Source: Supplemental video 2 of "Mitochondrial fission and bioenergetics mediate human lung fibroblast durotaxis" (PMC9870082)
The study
The authors culture primary human lung fibroblasts from donor lungs on collagen-coated polyacrylamide gels, of uniform stiffness or with a stiffness gradient meant to mimic fibrotic lung, and study mitochondria and cell migration.

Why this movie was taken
It belongs to a pair (Videos 2 and 3) following single fibroblasts on gradient gels with one of two peptides: P259, which blocks the interaction of the mitochondrial fission proteins DRP1 and MFF, or a TAT carrier peptide as control. The caption does not say which peptide is in this file. Single panel, greyscale transmitted light, no fluorescent marker visible. The direction of increasing stiffness is not labelled. The paper gives 24 h for single-cell tracking in Video 1; the same duration here is likely but not stated. There is no printed clock and the frame interval is not given. The white bar at the bottom is presumably a scale bar; its length is not given.

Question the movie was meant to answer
How does a single lung fibroblast behave on a stiffness gradient under this peptide treatment, in position and shape over time?

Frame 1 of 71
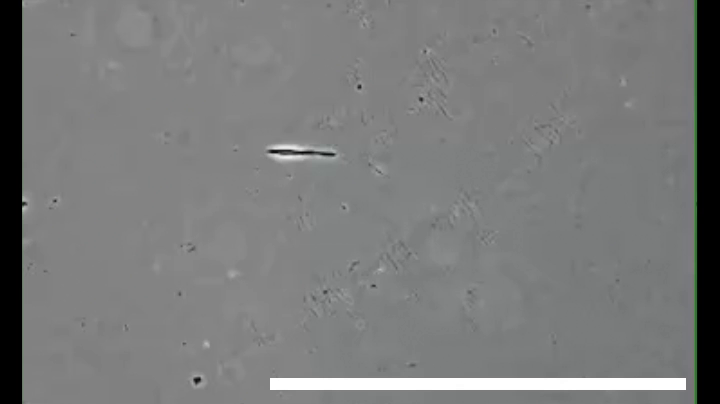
A lone primary human lung fibroblast sits on a collagen-coated polyacrylamide gel whose stiffness varies across the surface, with no neighbour in view to push or guide it. Such a cell grips collagen through integrins, pulls with actomyosin and reads the resistance at its focal adhesions. In many fibroblasts, adhesions on stiffer matrix mature and carry more force, so the cell spreads and may migrate up the gradient (durotaxis). Mitochondria probably matter because protrusion and contraction consume ATP. DRP1, recruited to the outer membrane by receptors such as MFF, divides mitochondria into smaller units that can be moved or remodelled. P259 blocks that pairing, whereas TAT alone should not; which one this cell received is unknown, and its mitochondria are not visible here.

At the start the fibroblast is a narrow, almost straight spindle with no broad lamellipodium. The strong phase halo suggests a body that is thick for its width and little spread, as expected on a compliant surface or with weak adhesion. The halo is heavier around one half, which probably holds the nucleus and most of the cytoplasm, while the other half tapers into a thin process. The cell is therefore elongated along one axis, but a single frame cannot tell which end leads, or which way stiffness rises.

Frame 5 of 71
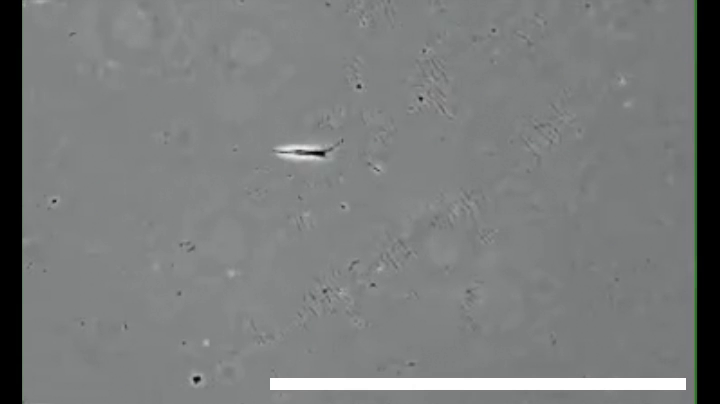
The fibroblast has begun to polarise, and the end that was a thin process now behaves like a front. Compared with its straight spindle, that end has thickened into a short wedge and sent out a fine branch, angled off the old axis and reaching slightly past the former tip. The opposite end has drawn in a little and tapered, and the strong halo now surrounds most of the cell, so cytoplasm, perhaps with the nucleus, has probably shifted toward the wedge. Only one new image lies between these two shapes, so how fast the change ran is unknown.

Actin polymerisation probably drives the branch, which would test the collagen through new integrin adhesions, while myosin pulls the cell body forward and releases the weaker rear grip. The blunt part of the old process has shortened beside the branch, so partial retraction leaving a thin, still-attached strand could also explain the fork. Net displacement is small, and one reorientation shows neither durotaxis nor a peptide effect.

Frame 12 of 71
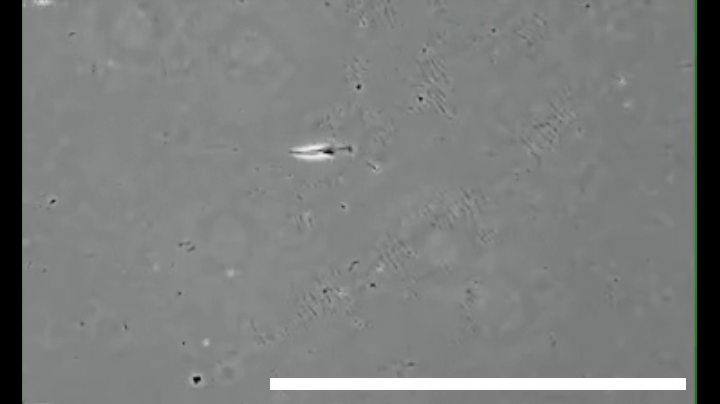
The fibroblast has taken a small, real step, with the fine branch as its front. In the one new image of this interval the branch tip has reached further while the rear has come in and the body has moved the same way relative to fixed gel debris. The rear advanced about one and a half times as far as the front, so the cell is about a tenth shorter, as expected if myosin contraction gathers the body before it spreads again.

The branch now lies almost in line with the body and ends in a small widened tip, probably a tiny lamellipodium or adhesion site. Tension between that tip and the body could have straightened it, or the process may have regrown along the axis. Either way, its persistence as the front weakens the earlier idea that it was only a retraction strand. Fibroblasts are known to move discontinuously, with transient protrusions and abrupt retractions of a narrow rear (PMC10881163), but the images here are too sparse to show the order or abruptness of this step. Whether it leads toward stiffer gel cannot be judged.

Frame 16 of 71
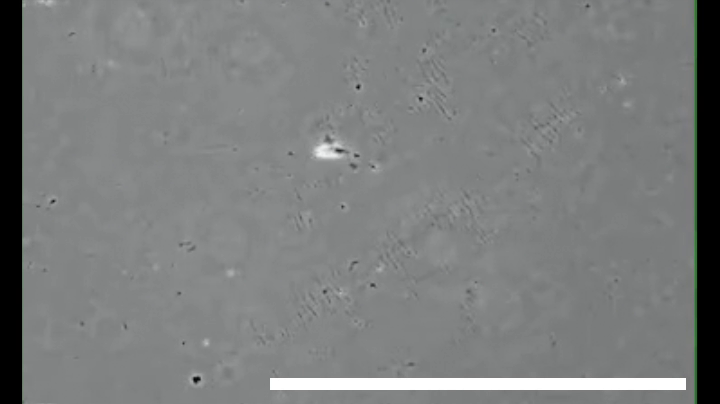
The fibroblast has pulled its rear in again while its front has stayed almost in place, so the cell is now compact, with a thicker, brighter phase halo. Myosin contraction against firm front adhesions and a weakly held rear would produce this. A small dark spot now lies where the rear tip had been, probably membrane and adhesion material torn off as the rear let go, although debris uncovered by the cell is possible.

The single front has given way to several short contacts: two small dark tips ahead, angled off the old axis, and a small projection from the flank. The cell is probably testing the collagen in several directions, with its polarity less fixed than before. Early rounding or partial detachment is also possible.

A small streak on the gel ahead of the front has been drawn toward the cell since the start, by about a tenth of the starting cell length, while marks elsewhere held still. The fibroblast may be pulling on it through a process too thin to see, which would be a hint of traction; a loose strand drifting is the alternative. This whole interval is a single acquired image, so nothing can be said about how abruptly the rear came in.

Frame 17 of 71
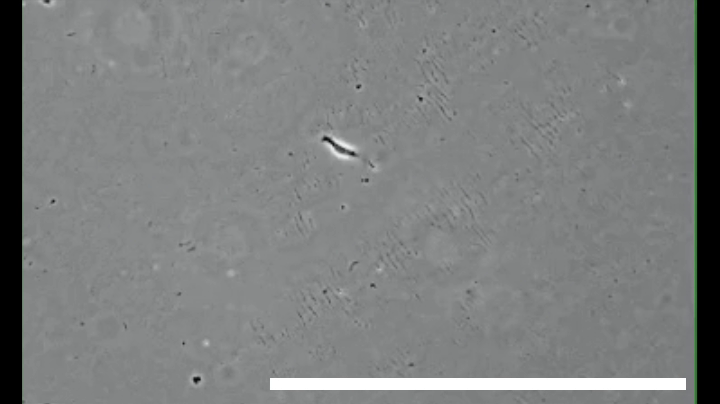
The fibroblast has narrowed into a spindle again and turned, so the compact state was temporary rather than the start of detachment. It is slightly bent, lies obliquely at about 30 degrees to its earlier axis, and is still short, about 60% of its starting length. Its dark body shows clearly between thinner halo bands, as expected if it has flattened onto the collagen, although the whole image also sharpens here.

One end now sits where the flank projection was, so that contact probably held and became a pole. The opposite end tapers toward the gel streak that already lay ahead of the cell at the start; the streak is not itself a new process, though a very faint thread may join the two. With the old rear released, actomyosin tension between the flank contact and grip near the former front would swing the body into line between them. The spot left at the old rear has stayed put, so it is no longer part of the cell.

A dark pair now lies clear of the cell near the former front tips, so one or both of those "contacts" may have been loose debris. The cell has mostly reoriented, with little net travel.

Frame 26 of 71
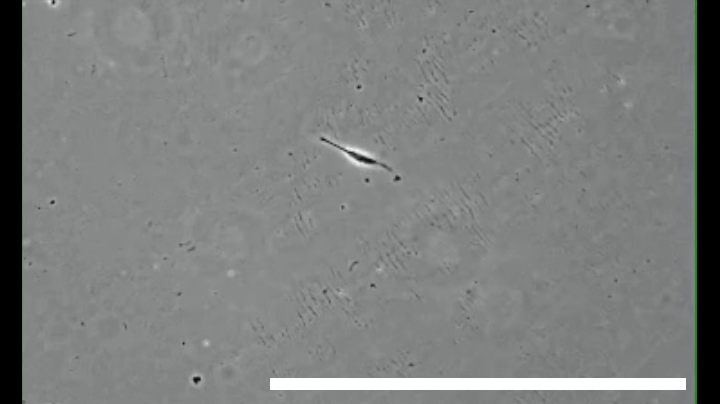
The fibroblast has committed to one direction: it extends a front and draws its body after it, while the old flank contact holds as the rear anchor. A leading process has grown out over the place where the gel streak lay, then reached slightly further and curved. The cell is now almost twice as long as the short spindle it started from, and its thick, haloed body, probably holding the nucleus, has moved forward relative to fixed gel marks. The rear tip barely shifted, but the cytoplasm behind the body drained into a thin, straight tail.

Actin-driven protrusion with new integrin grip ahead would explain this, with actomyosin pulling the body forward while the rear adhesion resists. The stretched tail suggests stored tension, so rear release may follow. The dark knob at the front could be a small adhesive tip or debris: the nearby dark pair now appears as a single particle.

The new course lies about 25 to 30 degrees off the original one. The cell therefore kept its general heading through the compact state but turned toward the side opposite its new rear anchor. The gradient's direction remains unknown.

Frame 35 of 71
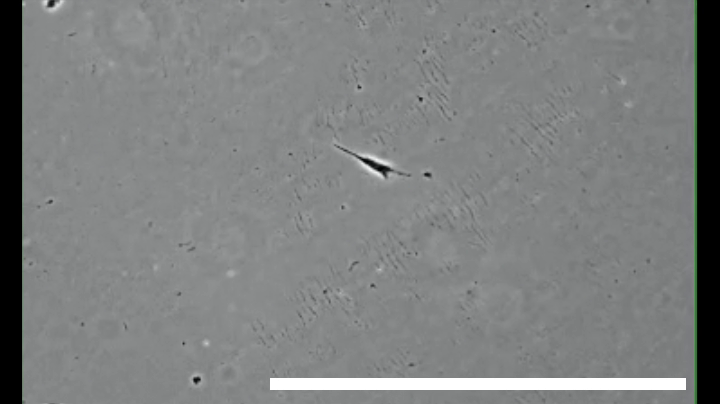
The fibroblast keeps travelling along its chosen axis, and the rear contact that anchored it now slips forward. The rear tip advances in two modest steps while body and front move a similar distance, so cell length hardly changes. Partial adhesion release, balanced by protrusion, explains this better than the sudden recoil I suggested might follow.

Before the second step, the front forked: a fine, curved side branch with a slightly widened tip reached out beside the main process. The branch then shortened to a blunt wedge at the front of the body, while the straighter process persisted and thinned. Actin probably built both, and the cell kept the direction with firmer grip; myosin-driven retraction or the body flowing into the branch base could have made the wedge.

The dark knob has moved ahead with the cell and now sits across a visible gap. It is therefore not fixed debris, but may be a loose particle being pushed or the tip of an unresolved filament. Neither stiffness preference nor a peptide effect can be inferred.

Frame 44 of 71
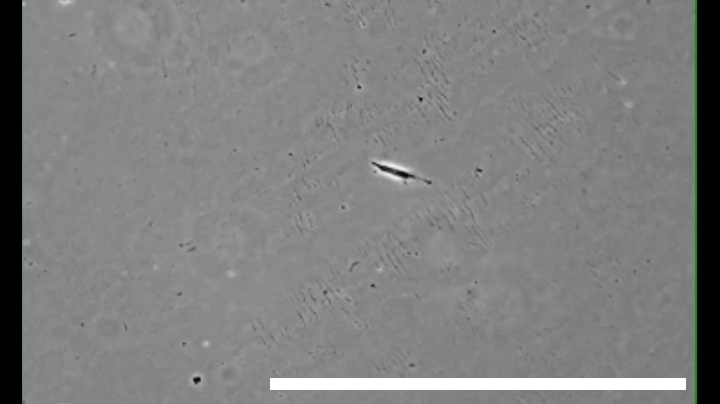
The fibroblast keeps moving the same way, but its rear now catches up with its front, so the stretched cell gathers itself into a compact spindle. First the tail slipped forward while the front tip held. Next both ends advanced together, and the side wedge merged into a smooth body. Finally the rear came in again over a nearly stationary front. The rear has moved roughly twice as far as the front, the cell is about a quarter shorter, and the long thin tail has been taken up into the haloed body.

Actomyosin contraction against a firmer front grip, with rear adhesions releasing in stages, explains this best. The leading process now ends in a small dark bulb, perhaps an adhesive tip. The alternation resembles the earlier extend-then-shorten cycle, but this time polarity is kept.

The dark knob moved away even while the front held, so it is probably a drifting particle, neither pushed by the cell nor its filament tip.

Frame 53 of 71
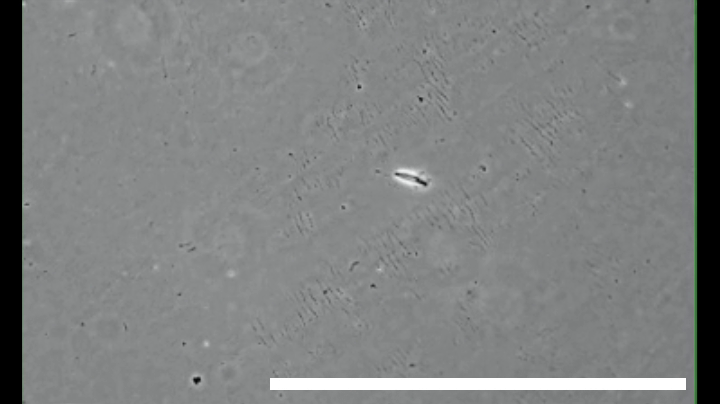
The fibroblast first finishes its forward step, then contracts from both ends into its shortest shape so far. In the first shift the rear slips forward about twice as far as the front, continuing the earlier catch-up. In the second, the rear comes in again while the thin leading process and its bulb are lost. The front now lies behind its furthest point and the cell is roughly 40% shorter than at the start of this interval. Its body has nonetheless kept advancing, by about a quarter of the starting cell length over the two shifts, so forward travel did not stop as the front gave way.

Actomyosin tension outlasting adhesion at both poles would explain this, so the front grip I called firm was only temporary. The broad, bright halo fits a thicker body less spread on the collagen. The compact state before the turn looked similar and was reversible, but partial detachment is possible.

A small spot stays behind the cell. It already lay beside the rear before release, and it slid slightly forward as the rear left, ending close to where the gel streak lay at the start. It could be that streak springing back once the cell's pull is gone, or debris or a stranded side contact. Whether polarity survives is unclear, since no new front is obvious.

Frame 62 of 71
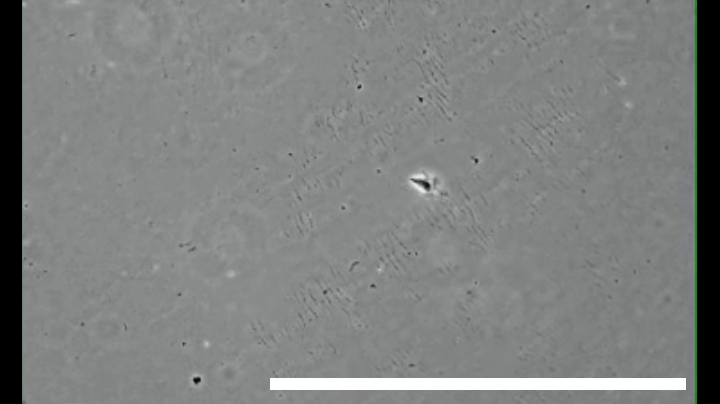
The fibroblast has kept its polarity and built a new front on the side it was already travelling toward. It first sent out a fine process with a dark tip while its rear slipped forward. In a second step the rear advanced further, by nearly half the former cell length overall, and the front opened into a small fan, with one short projection ahead and another toward the flank. The dark body is now a compact wedge, broad near the front and tapered behind.

The weaker halo around the fan suggests thin, spread cytoplasm, probably an actin-driven lamellipodium making fresh integrin contacts, while myosin brings in the rear. This argues against detachment and makes the preceding contraction look like preparation for another step. Ruffling or retraction remnants could also give this outline, and gel texture blurs the fan's edge.

The spot behind the cell stayed put, so it is not part of the advancing rear. Stiffness direction and peptide remain unknown.

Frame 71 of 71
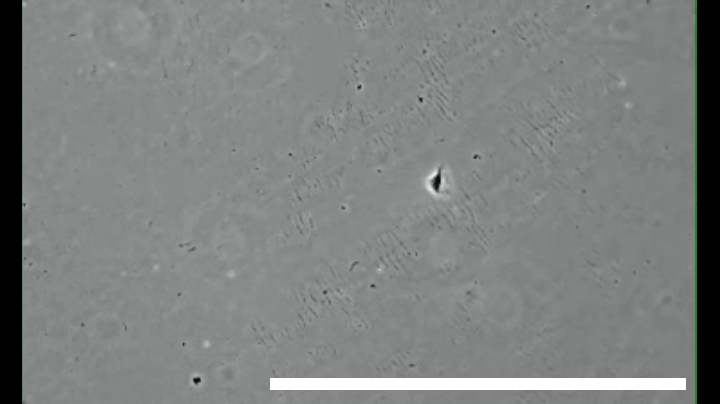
The fibroblast gives up its single front, tests several contacts and swings nearly crosswise to its path, while its rear keeps coming in. The fan I read as a new leading front did not last: the cell first became a broad, irregular body with several short projections. It then drew into a three-pointed star with the old rear and two side poles, and finally lost its rear point and narrowed into a short spindle between the other two. In that last step one side pole reached out while the other shortened, and the body shifted sideways toward the longer pole.

Competing actin protrusions, each with some integrin grip, probably shared the load until myosin released the weakest, the rear. The earlier turn followed a similar sequence, so the cell may be changing direction, and the final sideways shift favours that. However, it rests on a single image, and the faint, thin margin on the forward flank could be a lamellipodium, which would mean the cell is still advancing with its body broadside.

The body moved forward by about a third of a cell length, over a nearly stationary front. The fibroblast therefore ends motile and attached, but its next direction, and any preference for stiffness or effect of the peptide, cannot be judged from this movie alone.

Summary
A fibroblast crawls by extending an actin-driven front, gripping collagen through integrins, and using actomyosin tension to bring in the body and rear. That machinery is inferred here; only shape and position are visible. The cell began as a narrow spindle (frame 1), sent out a branch (frame 5) and gathered into a compact body (frame 16). It turned into a short oblique spindle using a former flank contact (frame 17), stretched to about twice that length with a thin tail (frame 26), and advanced as its rear slipped forward (frames 35–44). It shortened to about half its stretched length while still advancing (frame 53), opened a small fan ahead (frame 62), and finished compact and nearly crosswise to its path (frame 71). Its body travelled about two starting cell lengths, and net displacement was over 90% of the sampled path. The 71 frames hold only about 19 different images, each repeated. The interval is not given; if the movie spans 24 h, the images are about 80 minutes apart. Speeds within a step, pauses and sudden releases therefore cannot be judged.

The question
The movie answers this partly. It clearly shows one attached, motile fibroblast with persistent net travel (compare frames 1, 26, 53 and 71) and reversible changes between spindle and compact shapes (frames 16, 26, 53, 71). The cell never became broadly spread, and its compact ending gives no sign of lasting spreading as it moved. It does not show durotaxis: the stiffness direction is unmarked, and a single cell can travel straight by intrinsic persistence. The companion, Video 3, looks very different: its cell holds several long processes and its body stays within a small fraction of a cell length of where it began. The two peptides therefore go with one travelling and one stationary cell, but neither file is labelled and there is one cell in each, so this cannot be read as a P259 effect. Mitochondria are unseen. A peptide effect needs the labels, many tracked cells and uniform-gel controls.

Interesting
1. Travel direction outlasted loss of visible fronts. After the compact state at frame 16 the cell resumed by frame 26 about 25–30 degrees off its first course; after frame 53 it resumed the same course by frame 62. Internal polarity memory or a continuing external cue could explain this. I am confident of the path, unsure of the cause. Image Rac activity and centrosome position on uniform and gradient gels.

2. The flank projection at frame 16 probably became the rear anchor by frame 26, so a side contact may set the new axis and the modest turn. Confidence is moderate because intermediate shapes are poorly sampled. Image paxillin with traction forces at short intervals, and locally release that contact.

3. The gel carries patches of fine parallel ridges, many distant from the cell and present at frame 1, so the cell probably did not make them all. It ended beside one such band. Ridges could guide or obstruct it, but confidence is low. Map topography and stiffness by atomic force microscopy, then compare cells on ridged and smooth areas.

